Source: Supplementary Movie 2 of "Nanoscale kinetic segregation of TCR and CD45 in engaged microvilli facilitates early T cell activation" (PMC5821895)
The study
The authors use live-cell single-molecule localization microscopy to follow where the T cell receptor (TCR) and the phosphatase CD45 lie in the plasma membrane while T cells make early contacts with activating or non-activating surfaces.

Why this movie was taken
It shows the non-activating condition, a live Jurkat E6.1 T cell spreading on a coverslip coated with anti-CD45 antibody; a companion movie uses TCR-stimulating anti-CD3. Green dots are TCRζ-Dronpa molecules (PALM); red dots are CD45 immunostained with Alexa647 (dSTORM). Each dot is a localized molecule, not a cell or organelle. TIRF illumination detects only molecules within about 100-200 nm of the coverslip. Dronpa bleaches relatively fast, Alexa647 less so. Single panel, no printed clock. Each image pools many camera frames: the methods state 2-2.5 s per image, while the movie description mentions an accumulation of 10 s, so the exact interval is unsure. Scale bar 2 µm.

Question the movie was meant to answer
How are TCR and CD45 arranged relative to each other as the cell contacts an anti-CD45 surface, and does this change with time?

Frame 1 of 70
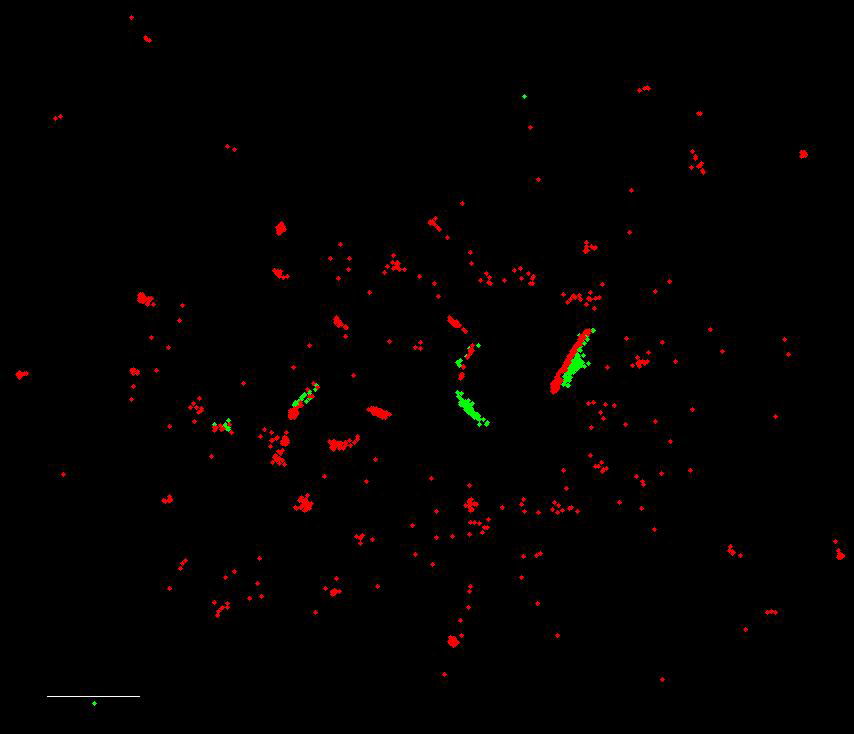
The Jurkat T cell is at an early stage of contact, probably touching the anti-CD45 glass through a few narrow pieces of membrane rather than a broad, flat footprint. Only membrane within about 100-200 nm of the coverslip is detected, and TCRζ-Dronpa is confined to a handful of patches, the largest of them elongated and up to about 1.5 µm long. Labelled CD45 is far more widespread, as compact clusters and scattered single molecules; the outermost ones could include dye stuck to the glass. The elongated patches are probably microvilli or membrane folds lying along the surface.

The TCR complex signals when Lck phosphorylates its ζ and CD3 chains. CD45 both primes Lck, by removing its inhibitory phosphate, and dephosphorylates those chains, so their spacing matters. CD45, with its bulky extracellular domain, is known to be depleted from close contacts, and Jurkat cells do this even on bilayers with null peptide-MHC, before any calcium signal (PMC10036606). Here the coverslip offers an antibody to CD45 but none to TCR, with poly-lysine also helping the cell stick, so the movie tests what arrangement arises without that trigger. CD45 was labelled before the cell landed, so the seen molecules are those free or mobile enough to reach the footprint, not necessarily those held by the glass.

For now the two are neighbours without fully mixing: the longest CD45 strip runs beside a TCR patch about 0.3 µm away, smaller patches interleave, and one central TCR patch has almost no CD45. Channel misregistration could contribute to the side-by-side offset.

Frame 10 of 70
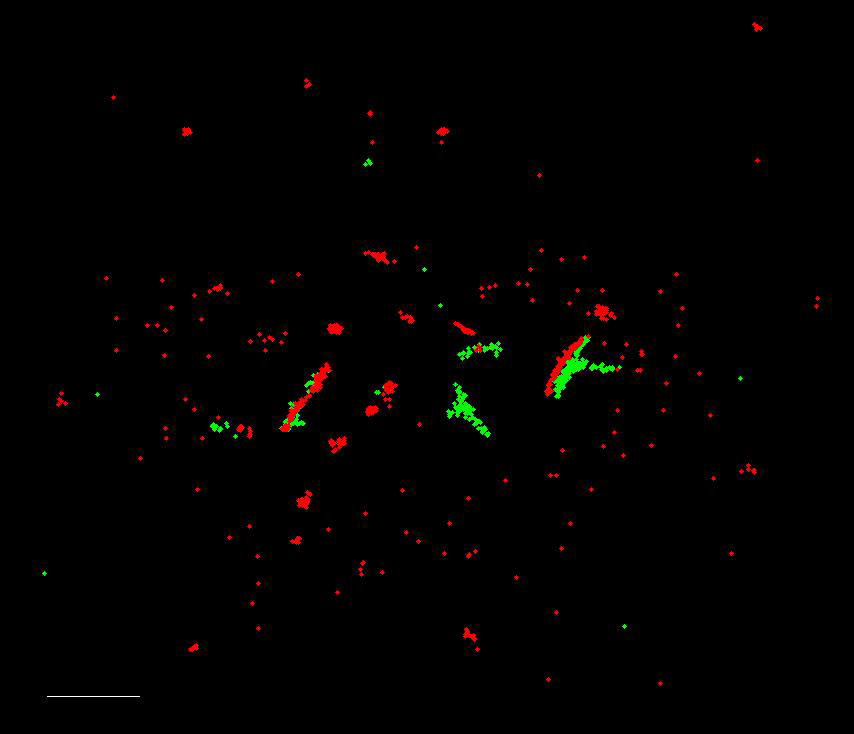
The cell is extending the contacts it already holds rather than laying down a broad footprint. The main TCR patches stay in place, so these membrane sites look anchored, but they grow outward: the largest sends out a side branch of roughly 0.8 µm, the central rod becomes forked, and the small patch above it lengthens into a strip. Probably more of the same folds or microvilli is being pressed within TIRF reach, perhaps with actin pushing, though lateral TCR movement or extra Dronpa photoactivation could also add molecules.

CD45 follows only some of this growth. In the patch on the opposite side of the cell from the largest, CD45 spreads from a compact cluster into a strip about 1.7 µm long, interleaved with TCR. The new branch and central fork remain almost free of it. TCR lies on opposite sides of CD45 in the two elongated patches, so a uniform channel shift cannot explain both offsets. Scattered CD45 thins, possibly through Alexa647 bleaching.

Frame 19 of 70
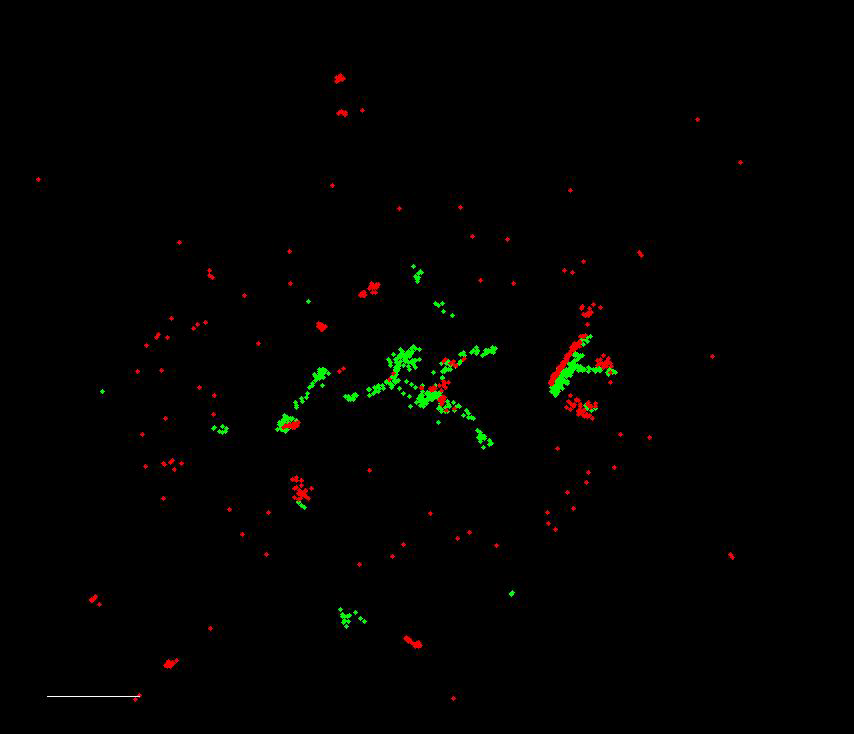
The cell is joining its separate central contacts into one branched network, about 3 µm across, probably as more membrane between neighbouring folds comes within TIRF reach. TCR first bridges the fork and the strip above it. A neighbouring rod then lengthens toward the fork, and a new TCR patch fills in between them. The older tips hardly move, so this looks like contact expansion rather than patches being transported together; lateral recruitment of TCR remains possible.

Near the lower cell edge a new site touches down, with CD45 arriving first. CD45 gathers in an arc almost 2 µm wide, draws together over several images into a rod about 1 µm long, and then disappears in a single image just as a few TCR molecules appear at the rod's outer tip. Probably a microvillus came down with its CD45-bearing side or shaft before its TCR-rich tip settled.

Elsewhere CD45 changes site by site. In the patch opposite the largest one, it shrinks to a remnant at one end while TCR persists, and clusters beside the lengthening rod disappear. Yet CD45 still lines the largest TCR patch, and new clusters enter the fork and reach the side branch. Uniform Alexa647 bleaching cannot explain this mixture of loss and gain: segregation and mixing coexist.

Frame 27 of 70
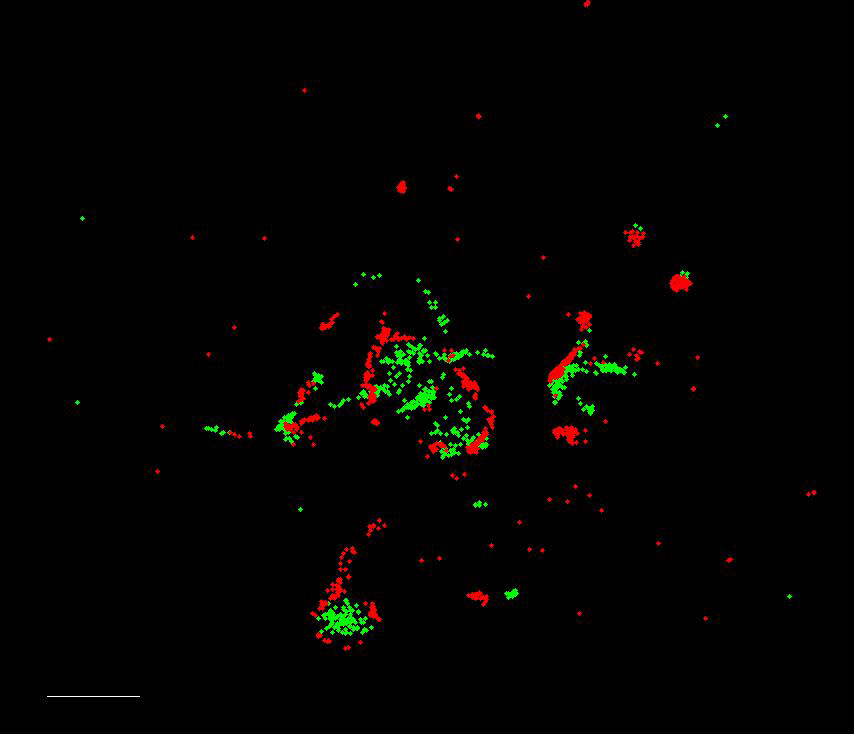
The cell is turning its branched central network into a filled contact about 3 µm across, with TCR spread through the interior and CD45 gathering in a broken rim along the edge. CD45 arcs appear early in this interval and persist, though individual segments shift and some CD45 stays inside. Edge segregation now dominates in the centre without deliberate TCR engagement.

At the lower cell edge, where CD45 had gathered before, the sparse TCR patch quickly becomes dense and widens from about 0.5 to 1 µm. No CD45 is localized beside it at first; then CD45 appears along its border, with a curved trail leading away from it. That bare phase is probably a sampling gap, because the paper's close-up of what appears to be this same contact (Supplementary Movie 4) shows CD45 around and partly among the TCR from the first images. There, about 30% of the CD45 lies within the TCR area at the start and about 1% by the end of this interval. So the two proteins probably start mixed and sort as the contact widens.

The trail suggests that a CD45-bearing microvillus shaft or fold runs into the contact while its TCR-rich tip flattens. Size-based exclusion from a tight interior probably clears CD45; in other T cells CD45 is already depleted from microvillus tips before contact (PMC8222282), which could help.

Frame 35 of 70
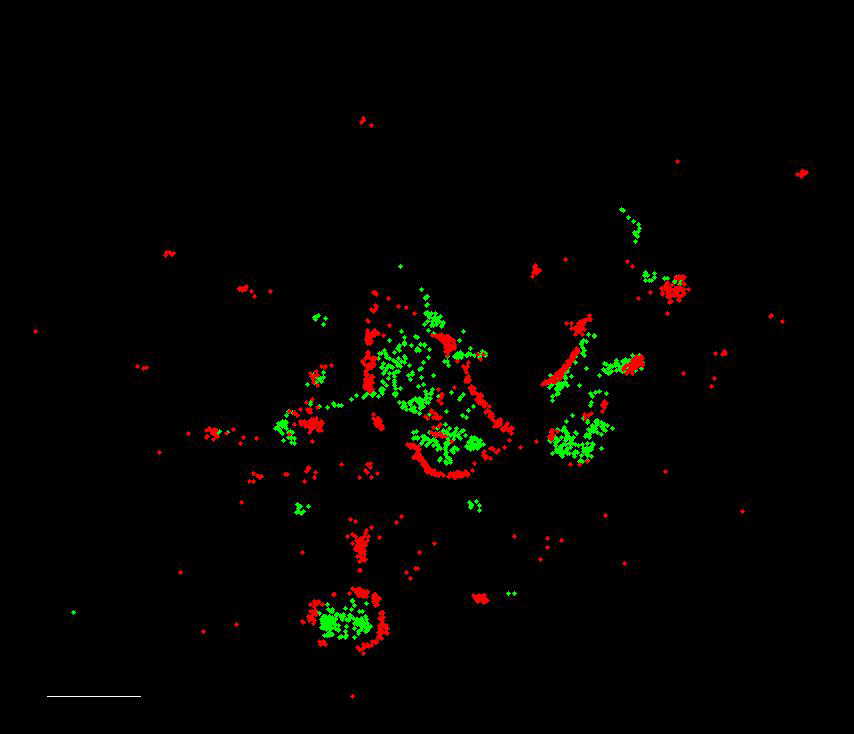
The cell is repeating the TCR-core, CD45-rim arrangement at several contacts, so segregation is spreading without deliberate TCR engagement. In the lower patch, CD45 closes into an almost complete ring and then widens from about 1.4 to 1.8 µm. The TCR core stays near 1.0-1.1 µm and its centre holds no detectable CD45, leaving a gap of roughly 0.2 µm, and the CD45 trail beside it becomes a separate cluster. In the central contact, the lower CD45 rim shifts outward and becomes a more continuous arc, though some CD45 remains between the TCR-rich lobes.

Below the largest TCR patch, a compact CD45 cluster vanishes within one or two images; TCR then accumulates in the same place into a dense area about 1.2 µm wide, with only a few CD45 molecules at its margin. This repeats the order seen at the lower contact, where CD45 also reached the site before TCR, so probably CD45-bearing membrane comes down first and a TCR-rich region then settles there. As at the lower contact, CD45 may still be present but undersampled while TCR fills in.

Probably CD45 is displaced from tight membrane contact as the gap narrows, although supply of fresh CD45 at the advancing edge with bleaching of older label could widen a ring too.

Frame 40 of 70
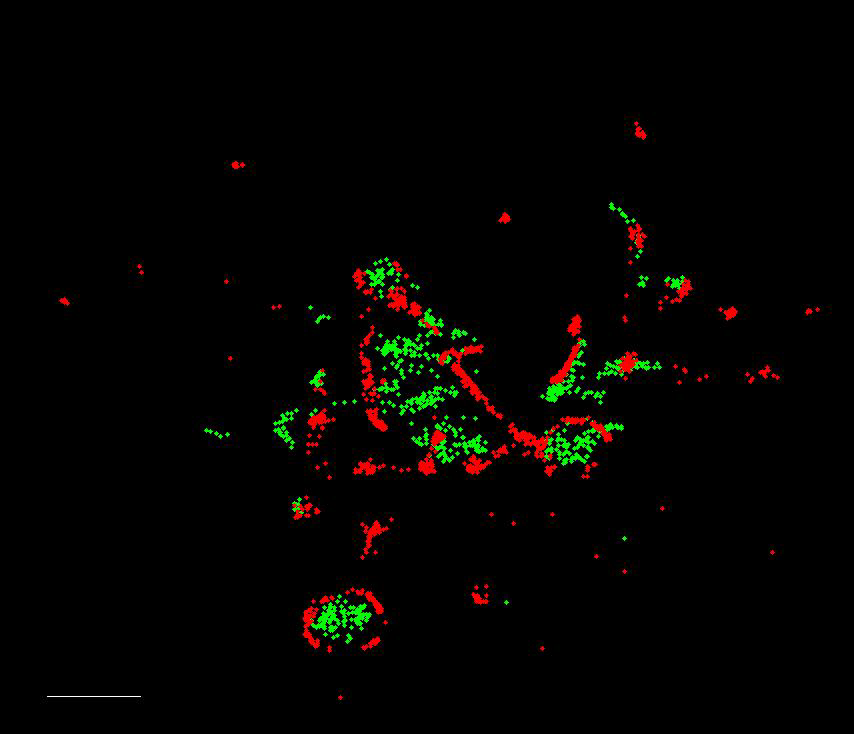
The cell is adding CD45 borders to contacts that TCR already occupies and linking two of them. The dense TCR area below the largest patch, previously almost bare of CD45, first gains a few CD45 molecules along its upper edge and then a persistent curved border, while its core stays about 1.2 µm wide. Meanwhile, CD45 extends from the rim of the central contact and bridges to this area, probably as the membrane between them comes within TIRF reach. The TCR zones themselves do not merge.

At the top of the central contact, a few TCR molecules gather into a patch, and dense CD45 flanks it only later. Scattered CD45 was already close by when the first TCR appeared, so which arrived first there is uncertain.

The lower ring stays near 1.8 µm, so its widening has paused without CD45 refilling the core. Continued outward growth is therefore not needed to maintain segregation. Bleaching is unlikely to be the main reason for the empty core, because CD45 in the surrounding rims is increasing, though it could still hide a few trapped molecules.

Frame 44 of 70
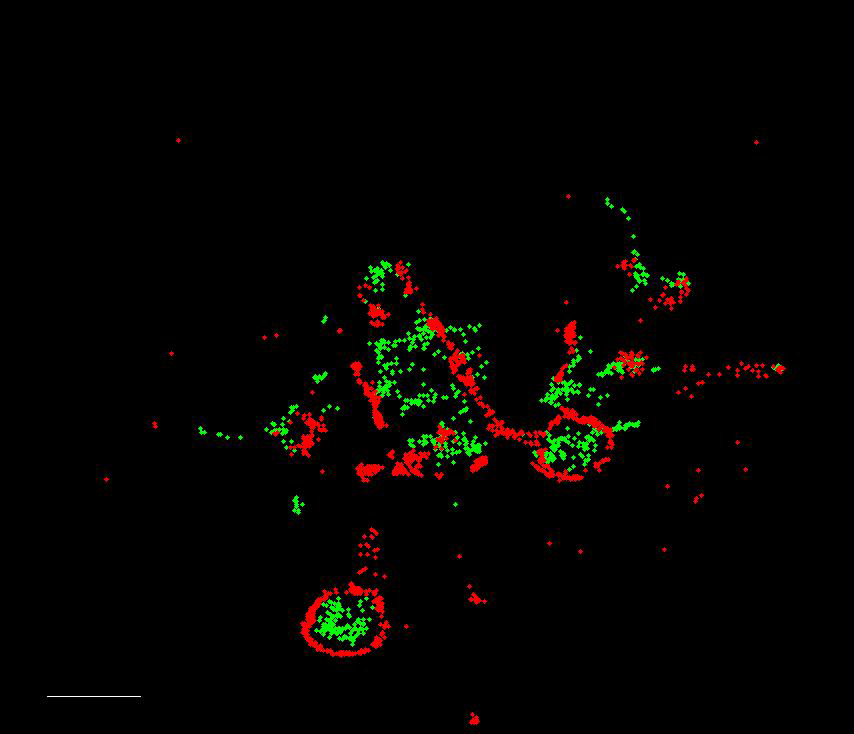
The cell is completing a second TCR-core, CD45-ring contact, so the organisation of the lower patch recurs at a separate site without deliberate TCR engagement. At the dense TCR area below the largest patch, CD45 first extends along the top, then down the side, and finally under the core, making a nearly closed ring about 1.7 µm across. The TCR core stays near 1.2 µm and does not fill the ring evenly: it nearly touches the side facing the central contact, leaving a wider gap opposite.

CD45 probably collects where membrane curves away from a tighter core. Capture by the coverslip antibody is not needed for such a border, because on anti-CD3 in the companion movie CD45 also lies outside the TCR-bearing contacts. Local gain around a stable core means dye bleaching alone cannot create this ring, though it could still hide CD45 inside.

The lower ring stays about 1.8 µm wide, with its core still nearly CD45-free. Segregation remains incomplete in the central contact: its CD45 border breaks and re-forms, leaving some TCR outside it, and a small CD45 cluster persists within the lower TCR lobe.

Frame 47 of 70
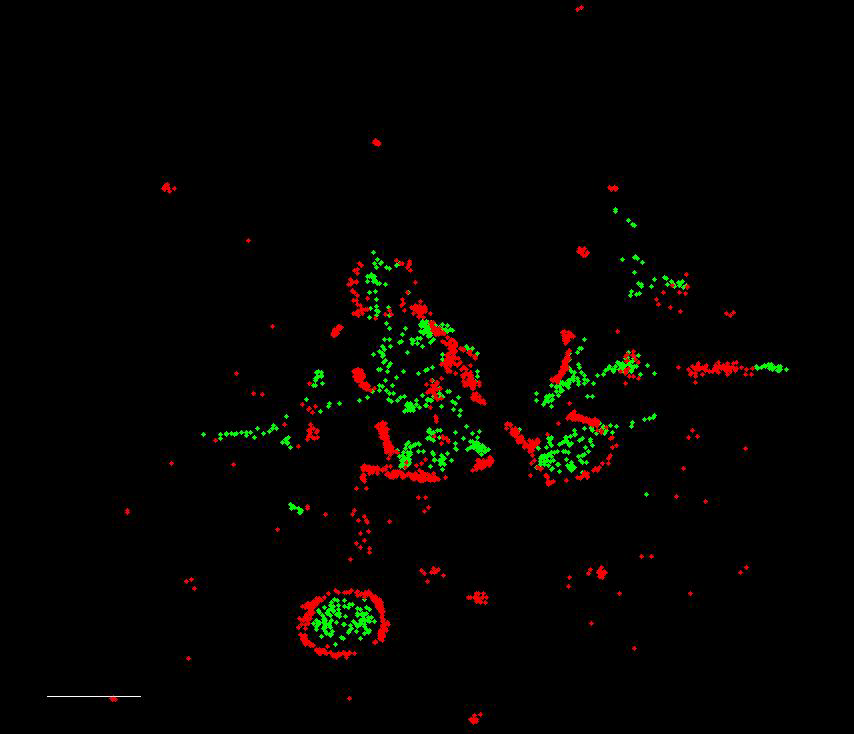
The membrane between the two linked contacts remodels while their TCR cores stay put. The CD45 bridge thins and then breaks, leaving a gap of about 0.6 µm and a stub on the second ring. That ring also becomes patchier at the side, although its core remains nearly CD45-free. Dense CD45 survives on both sides of the gap, so probably the intervening membrane lifted beyond TIRF reach, or too few CD45 molecules were sampled there; local bleaching or dye blinking could also thin the border.

At the same time the lower contact is briefly tied to the central one. The CD45 trail that runs from its ring becomes a thin, nearly continuous line about 2 µm long reaching the corner of the central contact, then scatters. It is probably a membrane fold or microvillus shaft, so the lower contact looks like an attached protrusion of the cell rather than a separate fragment.

In the central contact, the CD45 border on the side away from the bridge splits, and its lower piece joins the bottom border around the lower TCR lobe. CD45 also flanks much of the top TCR patch. The process reaching outward on the bridge side gains a TCR-rich tip with a dense CD45 strip behind it, probably a microvillus settling lengthwise. The lower ring stays about 1.8 µm wide.

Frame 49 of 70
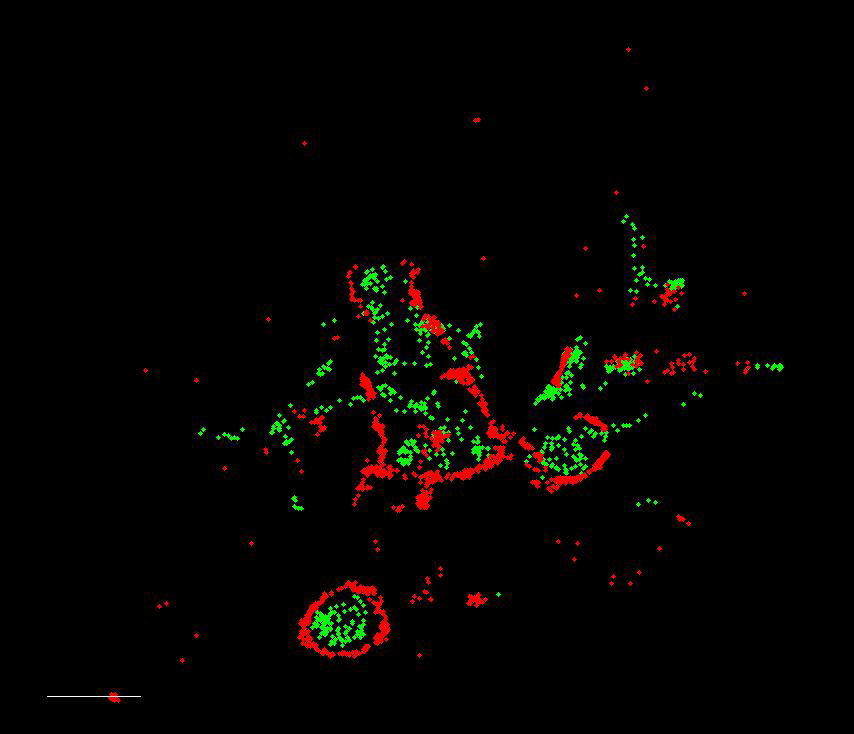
The cell reconnects its two neighbouring contacts and builds a more complete CD45 border around the lower lobe of the central one. A dense CD45 strand quickly spans the recent gap. The central rim then fills in along its bottom and bridge side, leaving only a narrow link to the second ring. The brief break probably reflected membrane dipping in and out of TIRF reach, or too few CD45 localizations at that moment.

CD45 now lines three sides of the TCR-rich lobe, and a short CD45 spur projects below it. A small CD45 cluster remains inside, so segregation is still incomplete and is not simply global loss of interior CD45 label.

In the lower contact, TCR briefly becomes denser toward one side while the CD45 ring stays about 1.8-1.9 µm wide. The core can thus rearrange without matching ring movement, though sparse sampling could contribute. The outward process loses much of its CD45 strip, so that settling was probably transient.

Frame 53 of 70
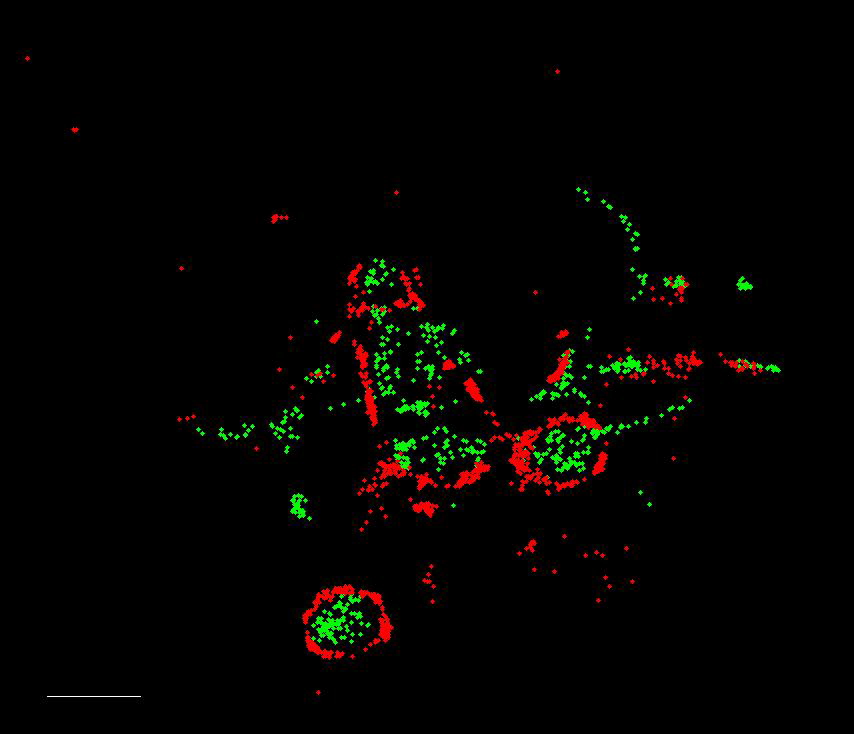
The cell is sharpening segregation at its two neighbouring contacts after a brief disruption. Their facing borders first break into clusters between the two TCR zones. The second ring then re-closes, along its top and outer side, and gains a dense CD45 band between its TCR core and the central contact. The core stays about 1.2-1.3 µm wide and nearly CD45-free, so the border is being rebuilt around a stable interior, probably where the membrane slopes away from the glass.

In the central contact, the CD45 cluster inside the lower TCR lobe disperses early, leaving a few scattered molecules. Label bleaching could explain that loss but not the gain at the ring. The bridge-side border joins the flank of the top patch into a nearly straight strand about 4-5 µm long, reaching the second ring, then breaks into segments, so this rim is still unsettled.

Farther out, a thin, curved TCR trail almost without CD45 is redrawn in image after image at much the same length, about 2.2-2.4 µm, consistent with a microvillus or filopodium already lying on the glass. The process below it regains CD45 along its length. The lower ring is unchanged, showing segregation can persist while neighbouring membrane remodels.

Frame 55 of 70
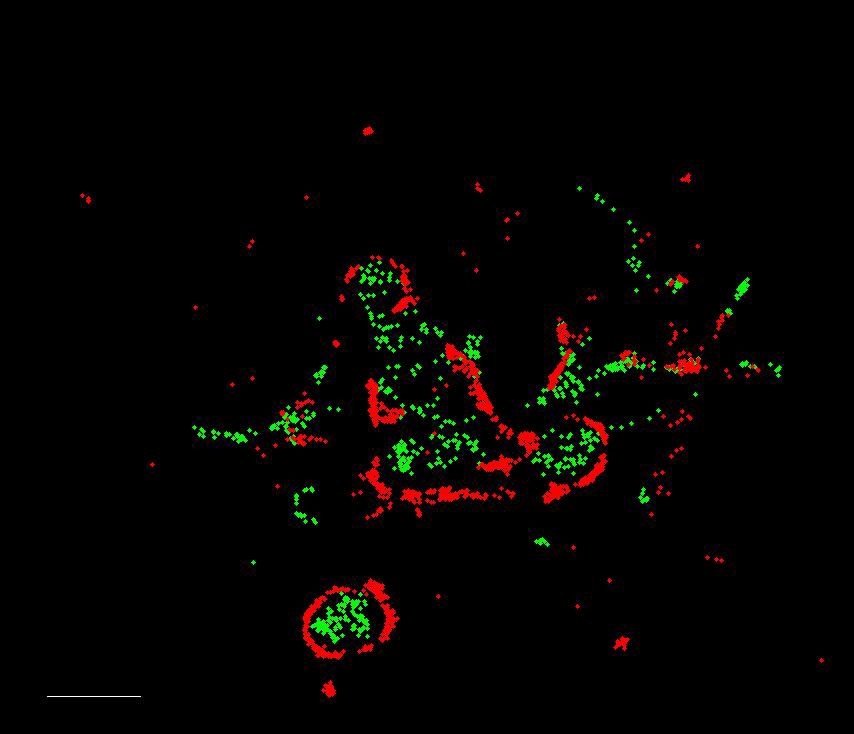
The cell is redrawing the border between the second and central contacts, which for now share part of an outer boundary. The dense CD45 band between them first breaks up along its lower part, then shrinks to a compact node, while the second TCR core stays in place and nearly CD45-free. Meanwhile, CD45 joins along the bridge side of the central contact. Its scattered lower border becomes a strand about 2.4 µm long, roughly 0.5 µm outside the TCR lobe.

Probably the membrane between the contacts is changing height, so its CD45-bearing slope moves in and out of TIRF reach; the TCR zones themselves do not move together. Turnover of labelled CD45 could look similar. The shared boundary still has gaps, and some TCR lies outside it.

Upper central TCR thins by about a quarter while the cell's total TCR signal holds steady, so redistribution or sparse sampling is likelier than Dronpa bleaching. The TCR trail beside the second ring mostly disappears, while an isolated distal TCR patch extends toward the outward process with CD45 behind it, suggesting continued microvillar probing. The lower ring persists.

